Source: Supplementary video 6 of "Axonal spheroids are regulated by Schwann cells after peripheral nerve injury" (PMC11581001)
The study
The authors cut the posterior lateral line nerve (pLLN) of living, anaesthetised 3-day-old zebrafish larvae with a laser, film the nerve distal to the cut, and follow axonal spheroids (calcium-rich swellings on degenerating axons) with and without Schwann cells.

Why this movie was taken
It is probably the vehicle-control half of a Schwann cell ablation test. Larvae carry HuC:GCaMP6s, a neuronal calcium sensor, and sox10:Gal4;UAS:NTR-mCherry, which lets Ronidazole kill Schwann cells; controls received vehicle from 2 to 3 days. One grayscale panel, apparently GCaMP6s with inverted contrast (darker means more signal); mCherry is not shown. Spinning-disk confocal, maximum projection. Anterior/posterior runs left/right and dorsal/ventral top/bottom. The clock runs from 00:05:00 to 04:55:00 (h:min:s), about 5 min per frame. Scale bar 10 µm.

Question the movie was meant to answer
What happens to the axonal calcium signal and any spheroids over about five hours after the nerve is cut, for comparison with larvae lacking Schwann cells?

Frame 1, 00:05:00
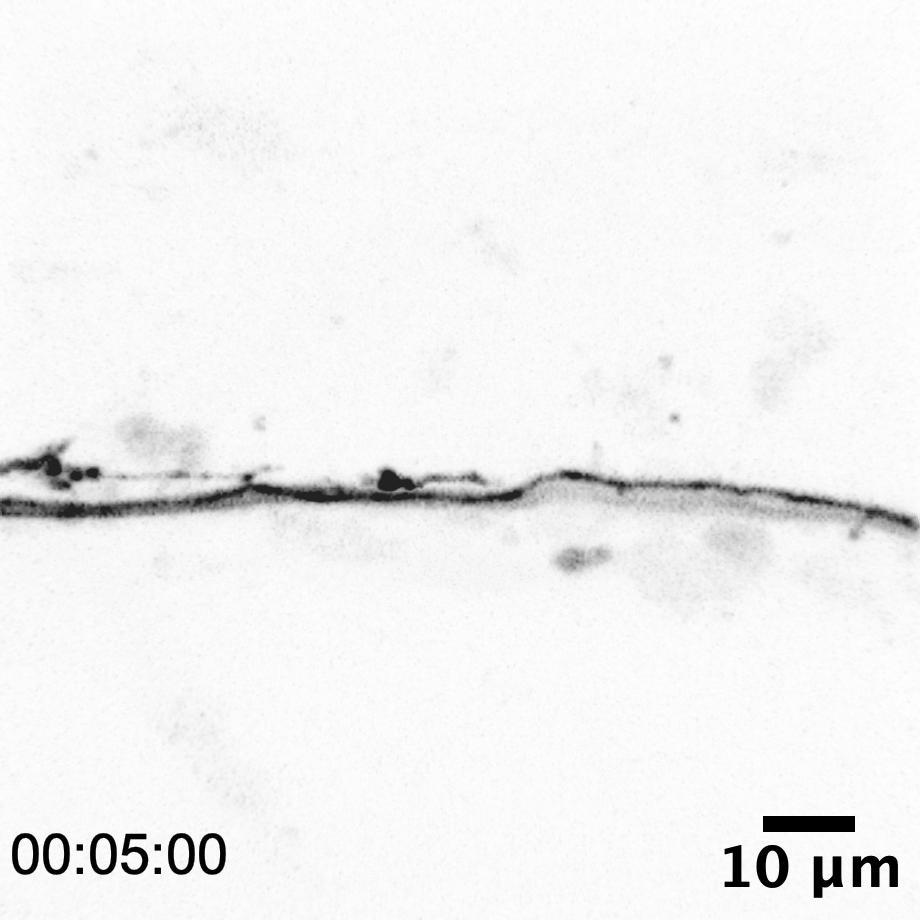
The posterior lateral line nerve is a bundle of mostly sensory axons that carries signals from the neuromasts along the trunk to a ganglion behind the ear, normally with Schwann cells wrapped along it. Once cut, the distal axons lose their supply from the cell body. In other work, loss of the survival enzyme NMNAT2 lets SARM1 consume NAD+; ATP then falls and calcium enters, and the membrane fails as the axon fragments (PMC8612704). GCaMP6s reports that calcium here. The experiment asks whether Schwann cells shape the axonal swellings. In this larva they have most likely been killed with Ronidazole: the file's place in the series matches the ablated member of the pair, although neither the cells nor their loss can be seen.

At five minutes on the clock, probably counted from the cut, the axons have not fragmented. The main bundle crosses the field as an unbroken cable with no distinct spheroids along it. GCaMP6s is uneven across the bundle: posteriorly, a strong dorsal strand runs beside fainter axons, which could mean unequal calcium, reporter expression or axon packing. Just dorsal to the nerve, a thin process carries strongly labelled, rounded swellings a few micrometres across. These could be early injury beads or pre-existing varicosities or endings of a side branch, since HuC labels neurons broadly. One frame cannot decide, so they are a baseline rather than proof of spheroid formation.

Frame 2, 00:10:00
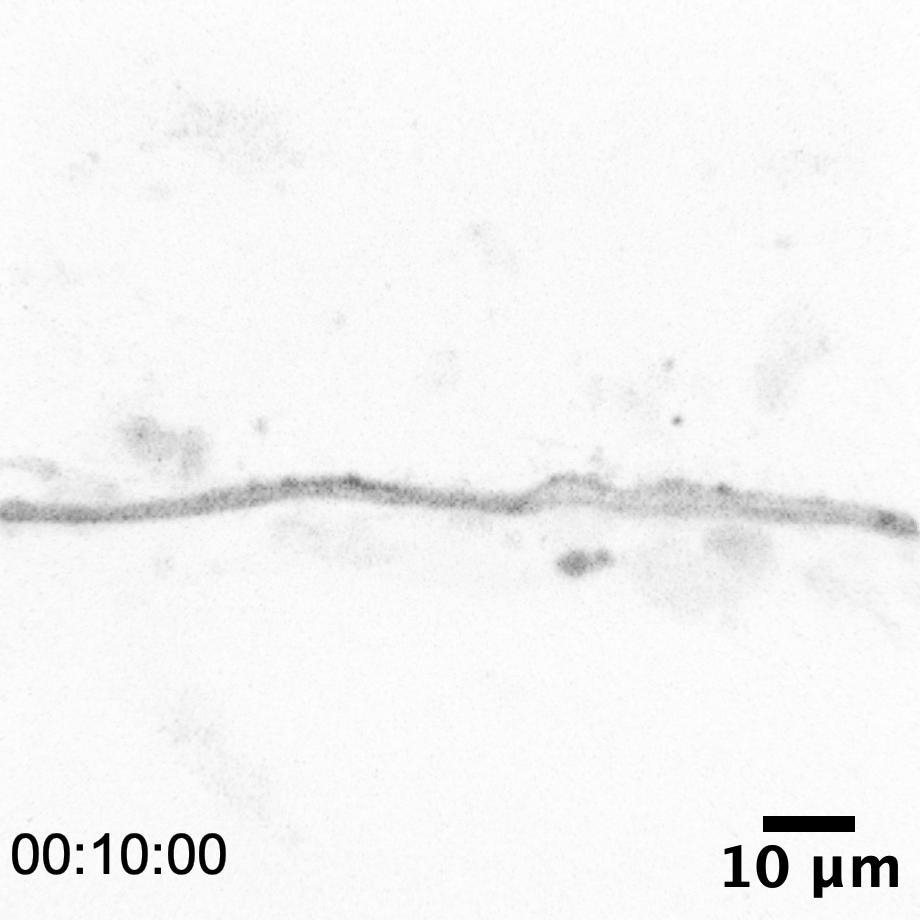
The cut axons have probably cleared an early calcium load. Between 5 and 10 minutes GCaMP6s drops sharply along the whole visible nerve, while the faint patches in surrounding tissue hold steady, so general dimming or bleaching is unlikely. In other axotomy work, injury sends a brief calcium wave down the axon, well before the late rise that accompanies fragmentation. Recovery here would mean the severed axons still have the energy and membrane integrity to pump calcium out or sequester it, though a burst of activity ending would look similar.

The strong dorsal strand has largely evened out with its neighbours, so the earlier unevenness was mostly calcium rather than expression or packing. The nerve remains continuous, without clear spheroids.

The beaded process just dorsal to it has almost vanished, leaving faint traces anteriorly. Its swellings therefore cannot serve as the stable baseline I suggested; they may have lost calcium, ruptured or retracted, and this interval cannot separate those.

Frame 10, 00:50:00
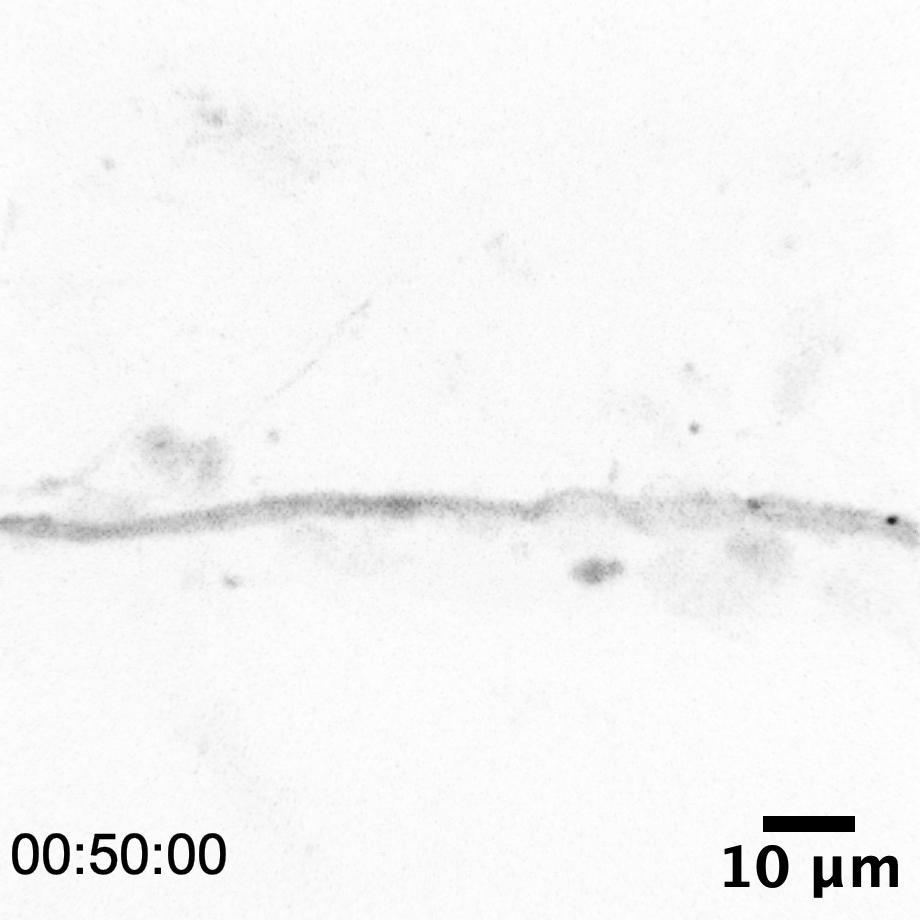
The severed axons appear to be in the lag phase: already cut off from their cell bodies, but not yet dismantling. Through 50 minutes the nerve stays an unbroken cable, and its GCaMP6s signal stays low, drifting slightly down without a second nerve-wide rise. This fits axons still restraining calcium, probably on remaining NAD+ and ATP, and weakens the idea that the early drop was merely a prelude to immediate collapse.

One local exception appears near the posterior end of the nerve. By 45 minutes an intense spot about 1 µm across is present, and it persists at 50. Calcium may be escaping control at a single site in one axon, through local entry or release from internal stores, but the spot is too small and too recent to call a spheroid; a bright reporter aggregate is also possible.

Outside the nerve, a fine oblique neurite dorsally and a small ventral spot become visible by 35 minutes. Either could reflect calcium rising in other neurites, growth, or a shift in the imaged depth, so neither is evidence of nerve degeneration.

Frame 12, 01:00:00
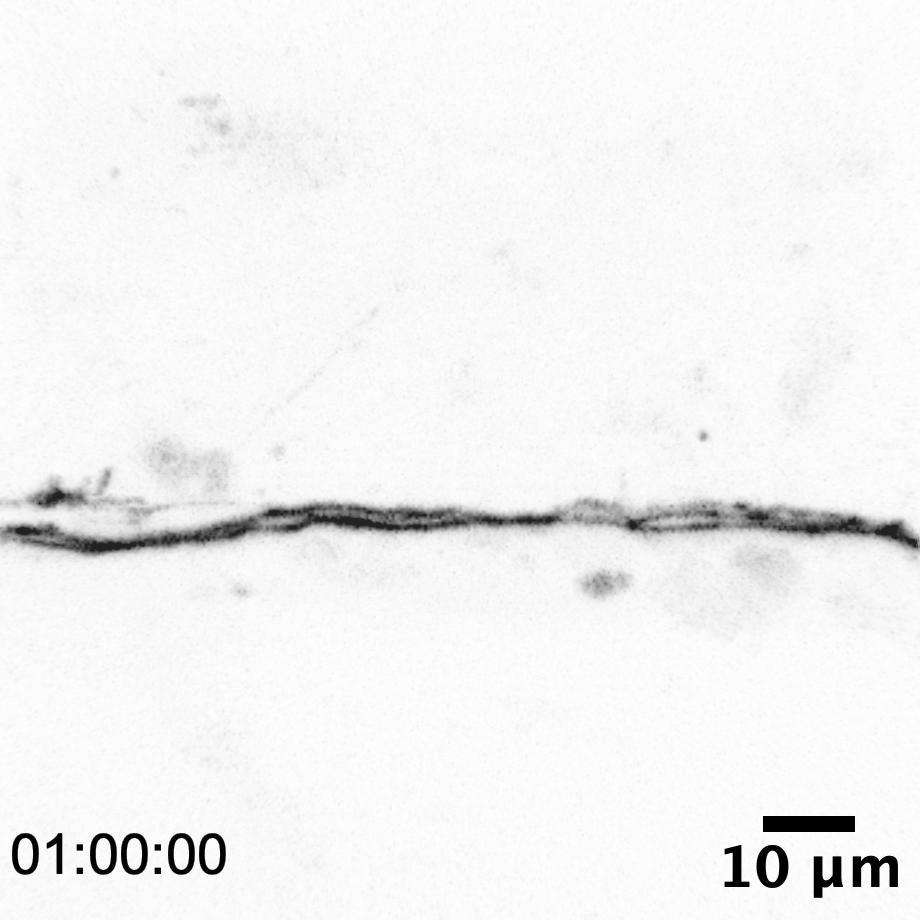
Calcium has surged through many of the severed axons at once, ending the quiet period abruptly. At 55 minutes the nerve is still as low as before; by 60 minutes GCaMP6s is high along nearly its whole visible length, while the surrounding patches and the oblique neurite stay faint, so this is not a general brightening. Individual axons now stand out as dark strands beside paler ones, so they are not all loaded equally. The strands remain continuous, without clear spheroids.

A rise this fast and widespread could be the onset of the terminal calcium rise, with failing pumps or channel-mediated entry, or a burst of firing in axons that remain excitable. Whether it clears will help decide.

The process dorsal to the nerve lights up again anteriorly, so it had probably lost calcium rather than ruptured. Nerve and process have now been high, low and high together, suggesting a shared driver and weakening my reading of the first drop as recovery from a one-time injury wave.

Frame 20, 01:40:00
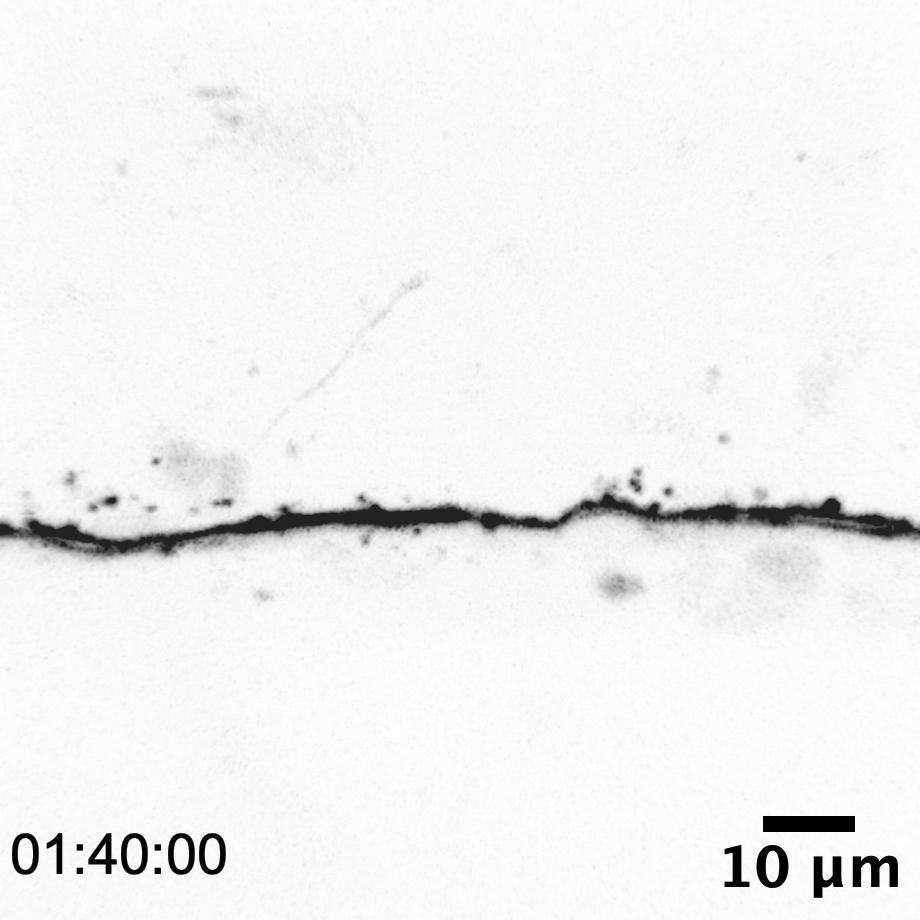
The severed axons have entered degeneration: within five minutes of the calcium surge, many swell into spheroids. At 65 minutes, rounded bodies a few micrometres across, saturated with GCaMP6s, stud the nerve, so the surge was probably at least partly a terminal calcium rise rather than only firing. Weakening of the cytoskeleton and water entry probably let the membrane balloon outward.

Spheroids are short-lived and arise in successive sets. Most of the first have faded by 75 minutes, while others appear or enlarge elsewhere. The process dorsal to the nerve breaks into separate beads between 75 and 80 minutes, the largest about 4 µm across, and these shrink to specks. Rupture, with loss of calcium and reporter, is likely; shrinkage or uptake by neighbouring cells is possible.

The nerve dims from 85 minutes and is palest at 90, then rises strongly by 100 as a continuous cable with few large spheroids. Surviving axons are probably loading calcium later than the first group, though firing could contribute. The oblique neurite stays intact and seems to lengthen slightly, so the damage is selective.

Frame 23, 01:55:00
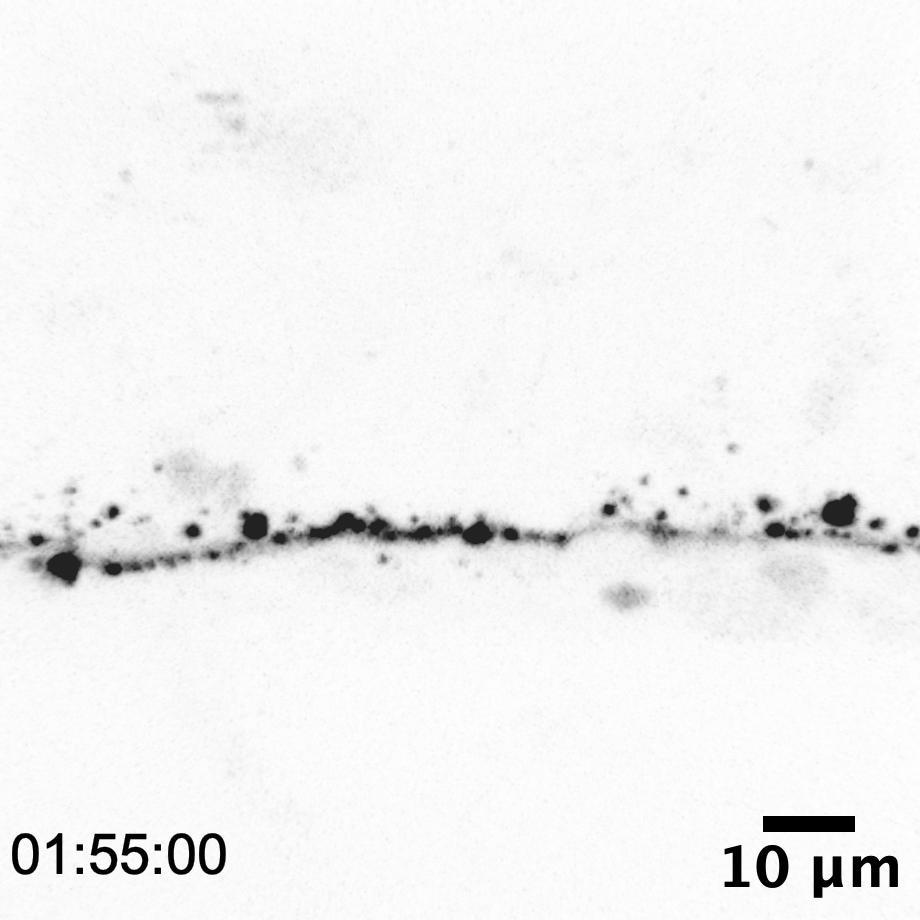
The second group of axons now breaks up, so the surge at 100 minutes was probably, for many of them, a terminal calcium load rather than firing. Posteriorly the nerve beads first, by 105 minutes, while the rest is still a strong cable; by 110 minutes spheroids stud the anterior and middle stretches too. This stagger could reflect different axons failing in turn or breakdown spreading anteriorly; one short field cannot separate them.

As spheroids round up to about 3–4 µm, GCaMP6s between them falls sharply. Axoplasm may be drawn into the swellings, or the thin segments may be severing and leaking reporter. By 115 minutes some swellings have disappeared or shrunk, a few large ones remain, and an anterior strand forms a row of fine beads. A faint strand still spans the bend, so complete fragmentation is not shown.

The oblique neurite loses its continuous line by 105 minutes. One distinct speck and a few faint ones lie strung along its former path, and by 110 minutes these too are nearly gone. The spacing favours fragmentation over simple retraction, so this neurite may have outlasted the first group of axons rather than escaped damage.

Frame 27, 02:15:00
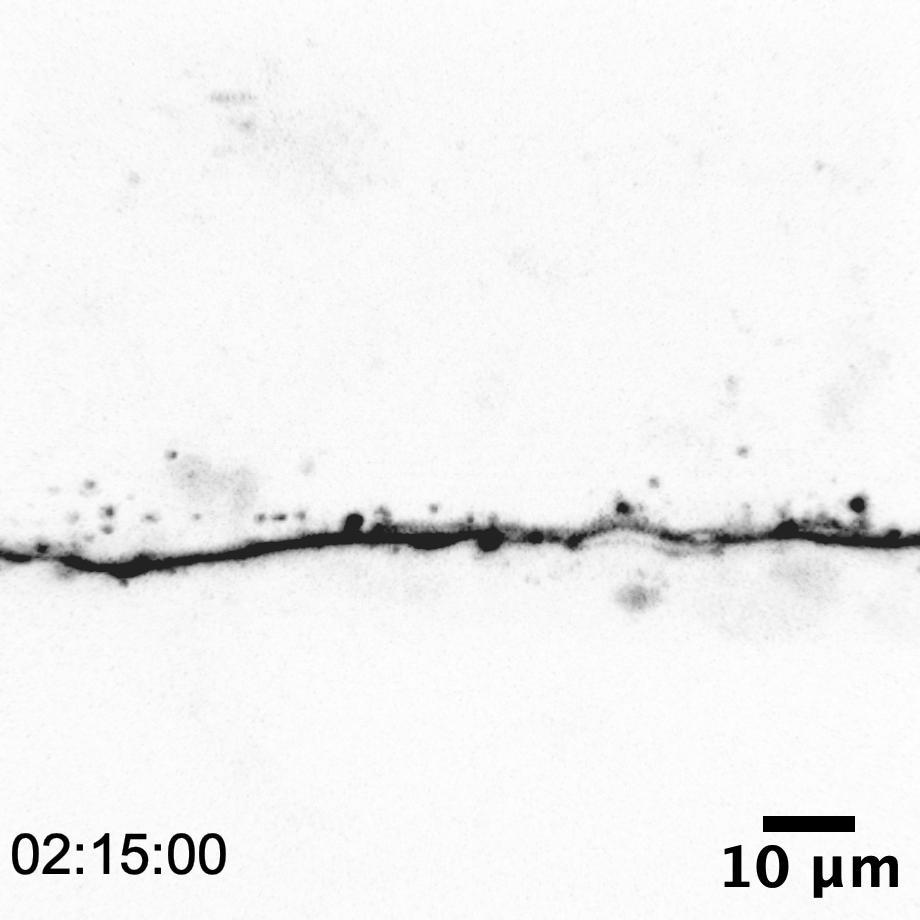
A third set of axons now appears to load calcium while the remains of the second set fade. Fragments would not rejoin into a smooth cable within 20 minutes, so the strands darkening here are probably axons that were still intact but dim among the beads; the faint strand across the bend was likely one of them.

This rise is slower than the surge at 60 minutes. GCaMP6s climbs from 02:00 in the middle stretch, spreads through the anterior stretch by 02:05–02:10, and is strong posteriorly by 02:10–02:15, though the bend stays paler. The surge at 01:40 also reached the posterior stretch last, yet beading began there first, so the order in which stretches load calcium does not by itself predict the order in which they break up. Slow leak or failing pumps would fit, and firing is not excluded.

The large posterior spheroid shrinks sharply by 02:00, whereas the large anterior one lasts until 02:10 and is no longer distinct at 02:15. Spheroid lifetimes therefore vary. Small specks remain dorsal to the nerve, probably debris awaiting clearance.

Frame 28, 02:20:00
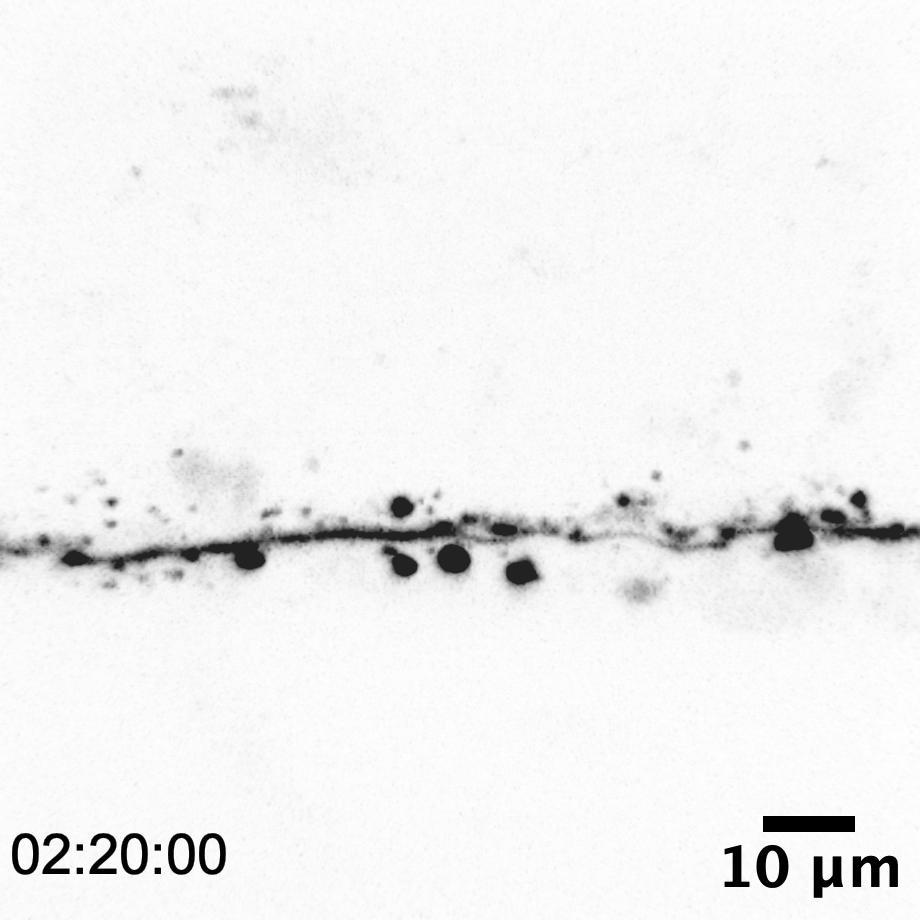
The third group of axons now breaks up, so the slow calcium rise that peaked at 02:15 was, for many of them, a terminal load rather than firing. Within five minutes the thick cable thins and several smooth spheroids about 3–4 µm across appear, strongly labelled by GCaMP6s. They lie mostly along the ventral edge of the middle stretch, with one dorsal and a large one posteriorly. Thickenings and a small bud at 02:15 were probably early swellings, though only the posterior one can be matched to a spheroid with any confidence.

Several spheroids bulge clear of the nerve. They probably balloon from axons at the bundle's edge, where there is room to expand; their connecting necks may be too thin to see, or already severed.

Signal falls most anteriorly, where fine beads now lie, fitting axoplasm drawn into swellings or leaking away. A thinner strand still runs through the middle stretch and faintly across the bend, so some axons probably remain unfragmented.

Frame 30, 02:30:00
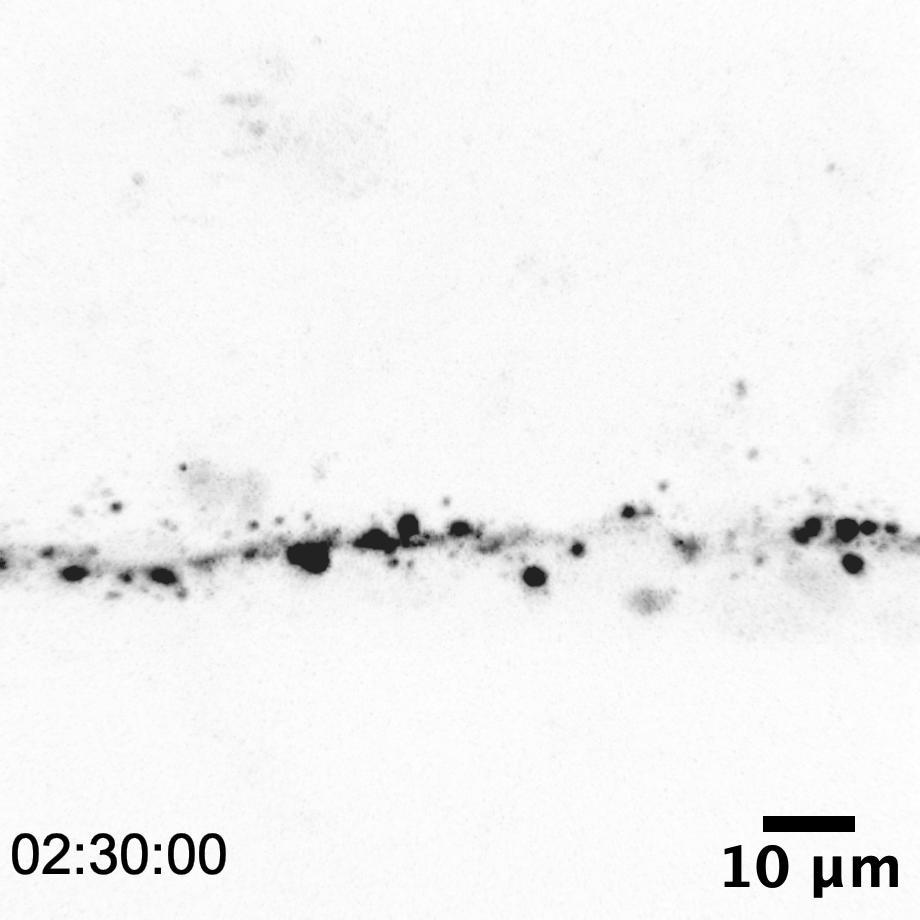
More of the axons that had outlasted the third breakup now fragment, so for them the strand left at 02:20 was a brief reprieve. At 02:25 it swells into a spindle in the middle stretch. By 02:30 its smooth outline is gone, replaced by large spheroids, one about 4 µm across, separated by hazy, weakly labelled segments. No strand can be followed across the bend. The haze may be leaked reporter, fine debris or intact axons at low calcium; since dim axons reappeared earlier, complete degeneration is still unproven.

Spheroids turn over as fast as they form. Of the ventral ones present at 02:20, two are gone by 02:25, another leaves only a pale remnant, and the most posterior of that group persists, slightly smaller. Such abrupt loss while neighbours stay saturated favours local membrane rupture over bleaching or a shared fall in calcium, though rapid engulfment is possible. The large posterior spheroid elongates, then is replaced by a cluster of smaller beads, probably by splitting, alongside a separate ventral spheroid that appeared by 02:25.

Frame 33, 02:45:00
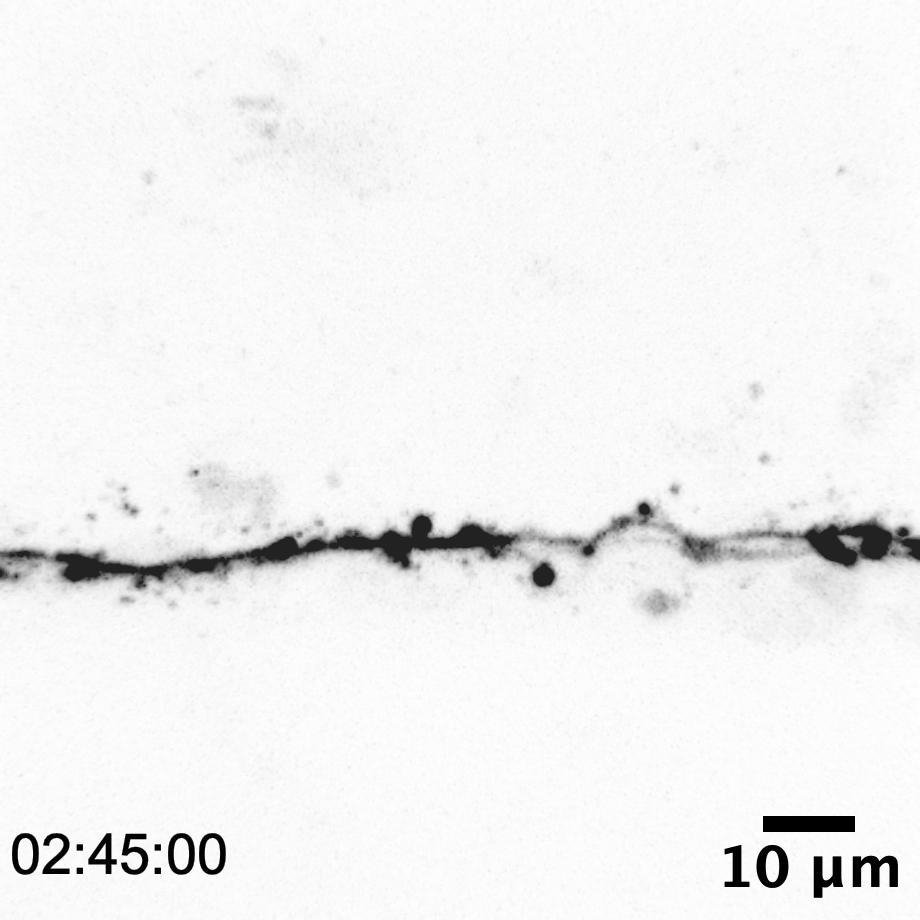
A fourth set of axons, hidden among the debris, now loads calcium. Through 02:35 the nerve is still beads and haze, but by 02:40 a thin, smooth strand high in GCaMP6s runs through the anterior and middle stretches, with fainter strands across the bend. Fragments are unlikely to reseal into a cable in five minutes, so at least part of the haze was intact axons at low calcium.

By 02:45 the strand thickens unevenly, with a new swelling in the middle stretch, probably early ballooning before another breakup. Two fine strands remain paler beyond the bend, so calcium is not rising equally along the nerve.

The largest mid-nerve spheroid disappears between 02:35 and 02:40, yet a dorsal spheroid and the isolated ventral one persist, the latter since about 02:20. Neighbours with such different lifetimes suggest that each spheroid fails or is cleared individually. The posterior beads become bulkier bodies, through swelling, crowding or newly loaded axons behind them.

